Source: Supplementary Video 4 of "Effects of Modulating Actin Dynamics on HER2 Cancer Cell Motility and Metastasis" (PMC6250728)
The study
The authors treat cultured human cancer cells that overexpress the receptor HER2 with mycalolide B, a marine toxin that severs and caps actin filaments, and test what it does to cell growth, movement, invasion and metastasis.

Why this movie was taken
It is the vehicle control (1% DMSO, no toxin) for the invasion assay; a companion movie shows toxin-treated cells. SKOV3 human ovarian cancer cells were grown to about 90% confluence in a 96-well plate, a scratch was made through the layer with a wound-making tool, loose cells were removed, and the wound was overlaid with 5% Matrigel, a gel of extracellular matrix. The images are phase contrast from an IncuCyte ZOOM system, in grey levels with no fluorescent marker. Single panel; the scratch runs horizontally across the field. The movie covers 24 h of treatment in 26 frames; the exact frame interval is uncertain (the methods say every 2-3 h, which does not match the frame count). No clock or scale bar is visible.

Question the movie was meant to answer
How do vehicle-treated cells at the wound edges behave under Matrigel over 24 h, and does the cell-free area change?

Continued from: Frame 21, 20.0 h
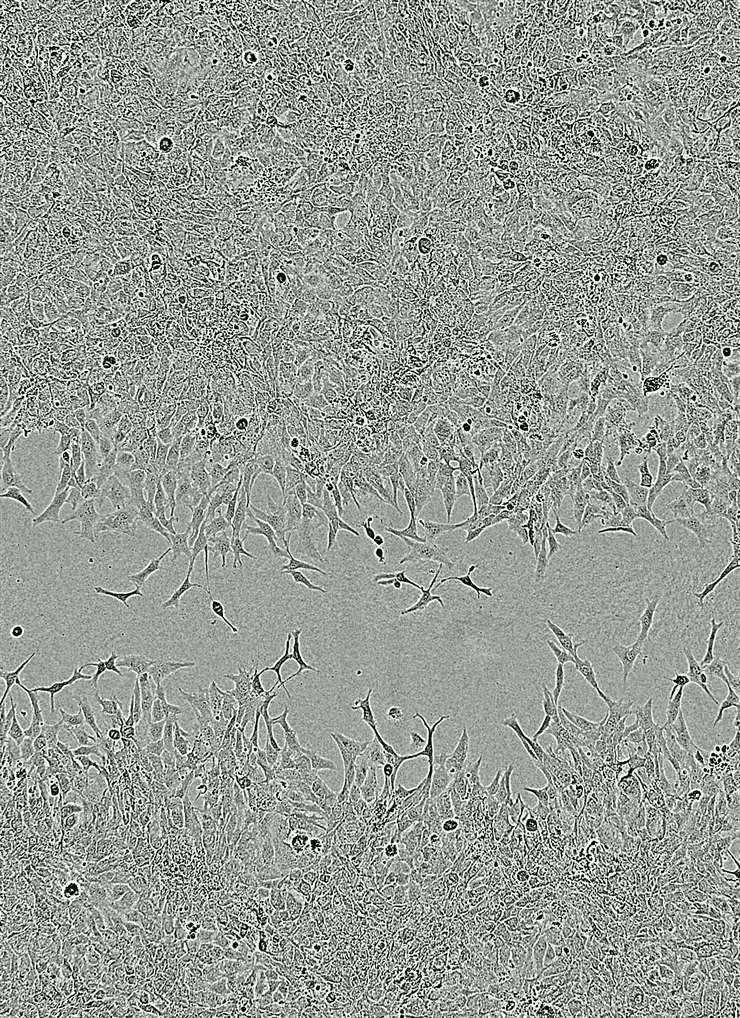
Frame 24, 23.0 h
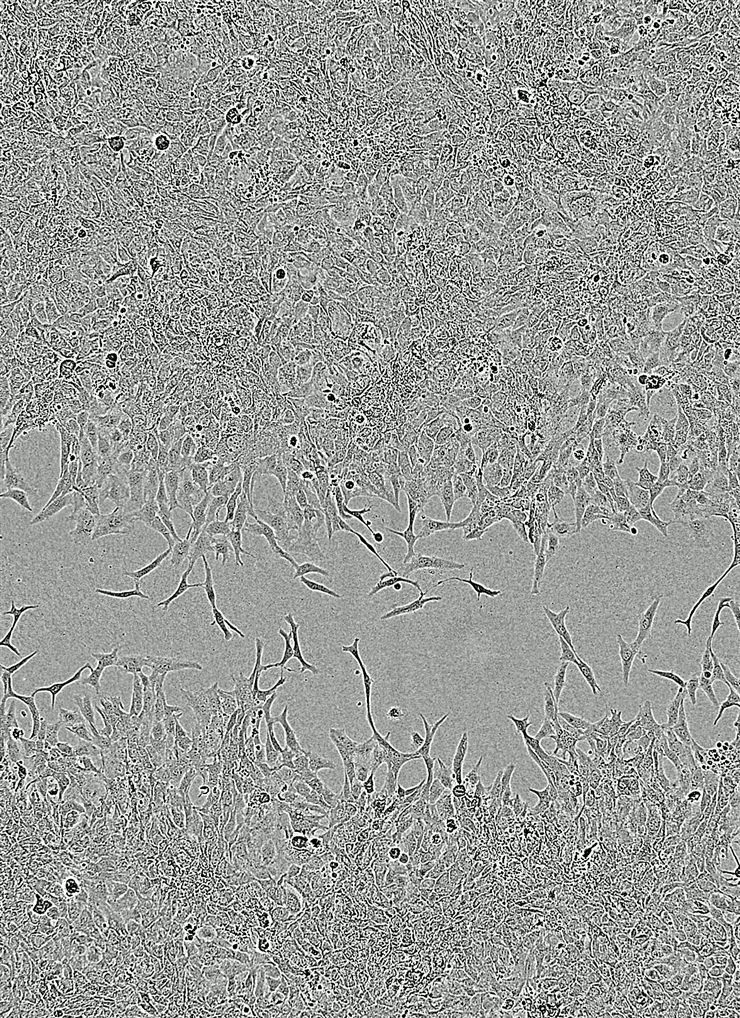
The cells that rounded are migrating again, and single leaders rather than the sheets carry the invasion. The first margin's compact longest leader becomes two-lobed by 21 h and two elongated cells in line by 22-23 h, so early mitotic rounding now looks likelier than simple retraction. The once-granular cell near the opposite margin goes from sphere to two linked, branched cells by 22 h, also fitting division, so its earlier shrinkage was reversible. Two bodies from the collapsed cross lengthen into spindles by 22-23 h and reach the free cells beyond; a round body at the tip of one stays round, perhaps dead.

A new leader from the opposite margin extends steadily toward the gap, its broad tip well ahead on a thin tail: probably actin-driven advance outpacing rear release. A paired cell group nearby has parted from the sheet by 23 h, its tail probably released. At one end, a long spindle from the first margin reaches almost to the opposite cells.

Behind the first margin, a round cell that has carried a bar since 16 h disappears at 23 h, leaving granules and no clear daughters. So long a rounding fits a delayed mitosis that ended in death or slippage better than normal division. Elsewhere in that sheet a cell rounds up beside one already round, and both stay round. Neither bulk front gains much, so closure remains incomplete.

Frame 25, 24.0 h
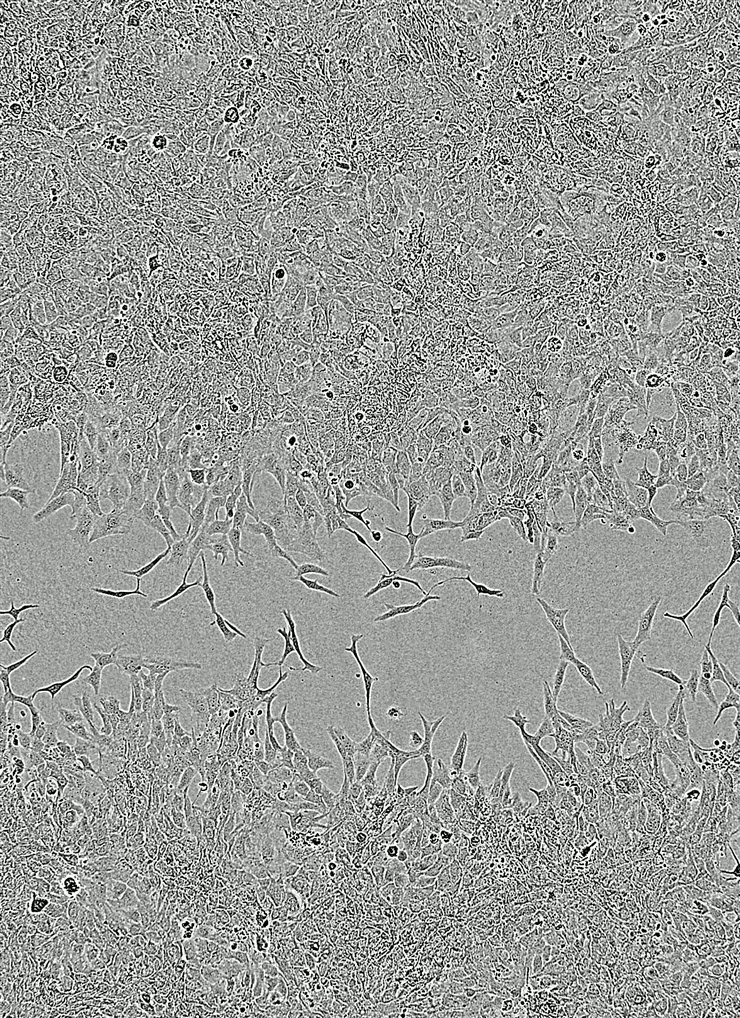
The leaders begin to bridge the wound while the sheets behind them barely advance. A cell ahead of the opposite margin extends its tip until it meets, or almost meets, a spindle from the first margin. The long opposite leader gains little, and a forked leader from the first margin reaches further across the gap. Actin-driven protrusion therefore still works, probably limited by slow rear release. Another opposite-margin cell shortens its trailing end, fitting rear retraction.

Far behind the first margin, one of two neighbouring round cells breaks into a cluster of small bodies, favouring apoptosis, though violent mitotic blebbing is possible; its partner stays round. At that sheet's edge, a cell becomes dense and compact, perhaps entering mitosis. In the opposite sheet, a round cell lying beside a dark, shrunken body breaks into granules, also favouring death, while a barred round cell near the edge disappears from view, probably by dividing or flattening.

Over 24 h, vehicle-treated cells narrowed the gap without closing it: early collective spreading and migration gave way to individual invasion, with division and some death behind. Division's contribution to closure remains unmeasured.

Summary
SKOV3 cells facing a scratch polarise toward free space. Actin assembly probably drives their protrusions, integrins grip the substrate or matrix, and myosin pulls bodies and tails forward; none of these molecules is labelled. From 0 to 2 h, crumpled border cells flattened and protruded, while cells far from the wound also spread and closed openings in the sheet. From about 3 to 8 h, cell bodies followed and both sheets advanced as loose ranks of tapered cells, giving most of the closure. From about 11 h the sheets slowed, and long-tailed leaders ran ahead, turned, released their tails or paused. From about 13 to 23 h, several leaders rounded up and were replaced by spread or slender cells, often a linked pair, fitting division followed by renewed migration. Behind the fronts, barred and paired round cells fit mitosis, while others stayed round for hours or fragmented and probably died. By 24 h single cells nearly or actually bridged the wound, but most of its length was still open.

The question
Vehicle-treated cells invade from both edges, and the cell-free area shrinks without closing. It falls by about 30% between 0 and 6 h and by about half at 13 h; by 24 h about 55% is gone (roughly 43-65%, depending on how thin cells are counted). Gains after 13 h are small and come mostly from individual cells. The movie therefore answers the descriptive question clearly: compare 0, 6, 13 and 24 h. In the companion mycalolide B movie the cells of both sheets are largely rounded by 2 h, and the area falls by only about 15-25% over 24 h. That fits a need for intact actin turnover, but it is one field each, and the treated layer starts sparser. The mechanism is only partly answered, because migration, spreading and division are not measured separately and Matrigel is invisible, so true invasion through gel is unproven. The 25 distinct frames fit hourly imaging, but no clock confirms it.

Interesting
First, leaders apparently divide inside the gap and migrate again (15 to 23 h, perhaps from 9 h), so proliferation may extend invasion as well as fill the sheet. I am fairly confident for four cells that became linked or neighbouring pairs, including the longest leader, and less for others. One of these had first shrunk to a small granular body, so shrinkage alone does not mean death. Nuclear and cell-cycle reporters, with and without a division blocker, would test this.

Second, the bulk fronts stall while leaders keep moving (from about 11 h). Slow rear release, weak cell-cell coupling, Matrigel resistance, mitotic pauses or fading signals could explain it. The stall is clear, its cause a guess. Imaging labelled adhesions, varying Matrigel and refreshing medium would separate these, with HER2 or myosin inhibitors testing the drive.

Third, some cells round up and end as granules or fragments without visible daughters: very large cells (6 to 9 h and 16 to 20 h), and a smaller one that carried a bar for about six hours (16 to 22 h). Delayed or failed mitosis is possible, perhaps of polyploid cells, with low to moderate confidence; blebbing mitosis or stress could look alike. Labelled histone, a caspase reporter and ploidy measurement would decide.

